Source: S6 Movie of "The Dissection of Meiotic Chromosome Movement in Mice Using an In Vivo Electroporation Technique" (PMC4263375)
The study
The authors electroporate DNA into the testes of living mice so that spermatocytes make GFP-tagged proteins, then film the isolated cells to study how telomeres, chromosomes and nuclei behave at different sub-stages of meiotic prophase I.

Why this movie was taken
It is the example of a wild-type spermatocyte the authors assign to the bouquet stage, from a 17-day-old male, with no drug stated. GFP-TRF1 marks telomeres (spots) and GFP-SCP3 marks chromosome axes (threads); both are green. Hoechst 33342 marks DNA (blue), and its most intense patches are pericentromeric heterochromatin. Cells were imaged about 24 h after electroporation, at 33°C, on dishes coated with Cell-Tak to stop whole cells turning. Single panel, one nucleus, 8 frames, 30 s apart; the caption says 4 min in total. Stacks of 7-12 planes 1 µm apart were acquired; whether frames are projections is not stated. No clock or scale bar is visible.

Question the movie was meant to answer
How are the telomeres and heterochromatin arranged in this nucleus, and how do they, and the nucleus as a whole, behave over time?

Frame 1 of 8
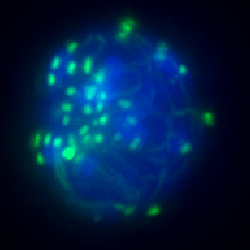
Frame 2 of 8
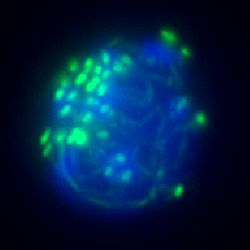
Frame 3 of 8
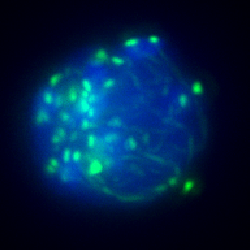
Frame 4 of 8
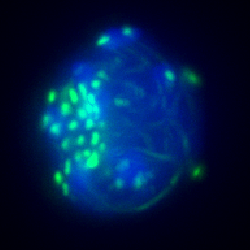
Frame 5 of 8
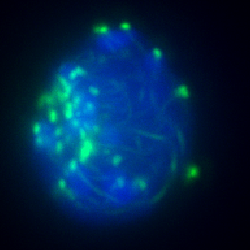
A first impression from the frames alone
The bouquet keeps its place while the rest of the nucleus turns past it. Seen: by eye, the middle of the TRF1 cluster ends within about 10–15° of where it began. It drifts perhaps 20° counterclockwise by frame 4, then returns. Over the same time the heterochromatin cap goes about 40–50° counterclockwise and stays there. The angle between cap and bouquet falls from roughly 110° to 65°. The notes describe a shared turn with unequal ends, but not this net slip of the cluster against the nucleus. Inference: the cluster may be held by something outside the nucleus, such as the centrosome, while chromosomes move relative to it. Bouquet identity could then be a place on the envelope that ends enter and leave, not a fixed set of ends. Known from other work: bouquets usually face the centrosome. Rolling in depth, or a changing set of visible ends, could also shift the apparent centre.

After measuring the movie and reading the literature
Telomere cluster stays while nucleus seems to turn
In one of one mouse sperm-forming cell filmed this way, the cluster of chromosome ends stays on the same side while dense DNA patches turn about 45-50 degrees in the flat image, but the film lacks the depth needed to tell a real slip from a rolling, deforming nucleus.

Two limits come first. The test that would decide this, cluster against heterochromatin in the 3D stacks with a centrosome marker, cannot be run on this movie. And I did not run a simulated control showing that my sphere fit can detect a slip.

What is seen, in 1 of 1 cell, is a divergence in the flat image. The heterochromatin cap moves from 47 to about 90 degrees, nearly all in the first 90 s; six patches give a best planar turn of 50 degrees. The telomere cluster goes from 177 to 160 degrees by linkage or 190 to 159 by densest spots. The cap-bouquet angle falls by about 60 degrees. The cluster moves a little more than the reader judged, and swings clockwise in frame 2.

Whether it is a slip is undecided. Individual patches turn by -29 to +85 degrees and a central patch moves to the rim, as a rolling, deforming nucleus might show. With the bouquet on the face of its own large patch, rigid 3D fits give median predictions of 152-169 degrees for frame 8; observed 160. The reader's refuting condition is thus met by one reasonable solution. But over seven intervals that solution beats 'no movement' in three, ties in one and loses in three; the opposite face wins only in those three. Neither fits throughout. Residuals reach 17-20 degrees, and near-equal fits reach 255 degrees. Local motion of ends or patches is therefore likely, and a held cluster remains possible.

The one other bouquet movie, S8, shows no slip: main patch 191 to 168, densest telomere region 204 to 162. That peak is noisy and the cell weakly polarised, so this is weak counter-evidence. In S7 the centrosome stays at 230-246 degrees in 20 of 20 frames while heterochromatin rotates (Fig 5C), but that is a pachytene cell without telomere label.

The paper already says clustered telomeres are constrained near the MTOC, free ones keep moving, and rotation is largely suppressed in the bouquet stage. It does not, in what I read, report heterochromatin turning past the cluster. Live mouse oocytes are known to form and dissolve bouquets in rotating nuclei. What is left is small: this example of suppressed rotation contains a projected patch turn of 45-50 degrees. The holder and any exchange of ends are untested; spots lie 0.09-0.14 radii apart at 30 s steps.

Verdict: projected divergence real in one cell; slip undecided, roll plus local motion modestly favoured.

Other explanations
1. Real slip: cluster held near the centrosome while chromatin turns past it (about 30%). For: neither face gives a consistent rigid fit; with the other face the 1-8 prediction is about 261 deg against 160 observed, a slip near 100 deg. From frame 4 to 8 the cluster moves 199 to 160 while the planar patch turn grows only about 9 deg. Authors find clustered telomeres slower, fixed-cell bouquets beside gamma-tubulin, and a stable MTOC in one pachytene movie; I measure that MTOC at 230-246 deg in 20 of 20 frames. Against: the cluster itself wanders (144 to 199 deg), so it is not simply pinned; S8 does not show a slip; no centrosome marker in S6.

2. Changing visible members or merged spots shift the centre (about 15% as main cause). For: linked count 23-34, spread 0.27-0.46R, saturation. Against: linked, densest-spot and left-side measures give similar net change.

3. Whole-cell turning (about 5%). A rigid turn alone cannot change the cap-bouquet angle unless it includes roll; Cell-Tak was used.

4. Bouquet ends entering and leaving: untested. Spots are about 0.09-0.14R apart at 30 s steps, so identity cannot be followed.

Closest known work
Nearest: PMC4263375 (source; opened). Same cell, same idea of telomeres constrained near the MTOC. Left as new: only the measured cap-bouquet angle and the projected patch turn in this one cell.

PMC6096571 (opened): live mouse oocytes with tagged SYCP3; bouquets form, dissolve and re-form, nuclei rotate. The passages read give no fixed cluster site in a turning nucleus.

PMC3359977 (opened, passages): yeast telomere-cluster distance to the spindle pole body across populations; cluster transient; no slip in one nucleus.

PMC13596425 (preprint; opened, passages): nuclear rotation and bouquet defects in Nemp1-null mouse meiocytes; not this relation.

PMC8531508 (opened, passages): zebrafish review; gamma-tubulin at the bouquet region and motion noted.

PMC4704784 (opened, passages): zebrafish oocyte bouquet and polarity; no rotation result in the passages.

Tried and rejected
Left-side spot mean (biased towards staying put). Smoothed density peak (jumps between clumps). Intensity-weighted centre (144 to 140 deg; pulled by far-side spots and saturation). Nuclear outline axis as rotation reference (jumps from -4 to -55, does not follow patches). Rigid fits without P2 (143-266 deg, too ambiguous). Not run: simulated control for the sphere fit; single-telomere tracking (spacing too small for 30 s steps).

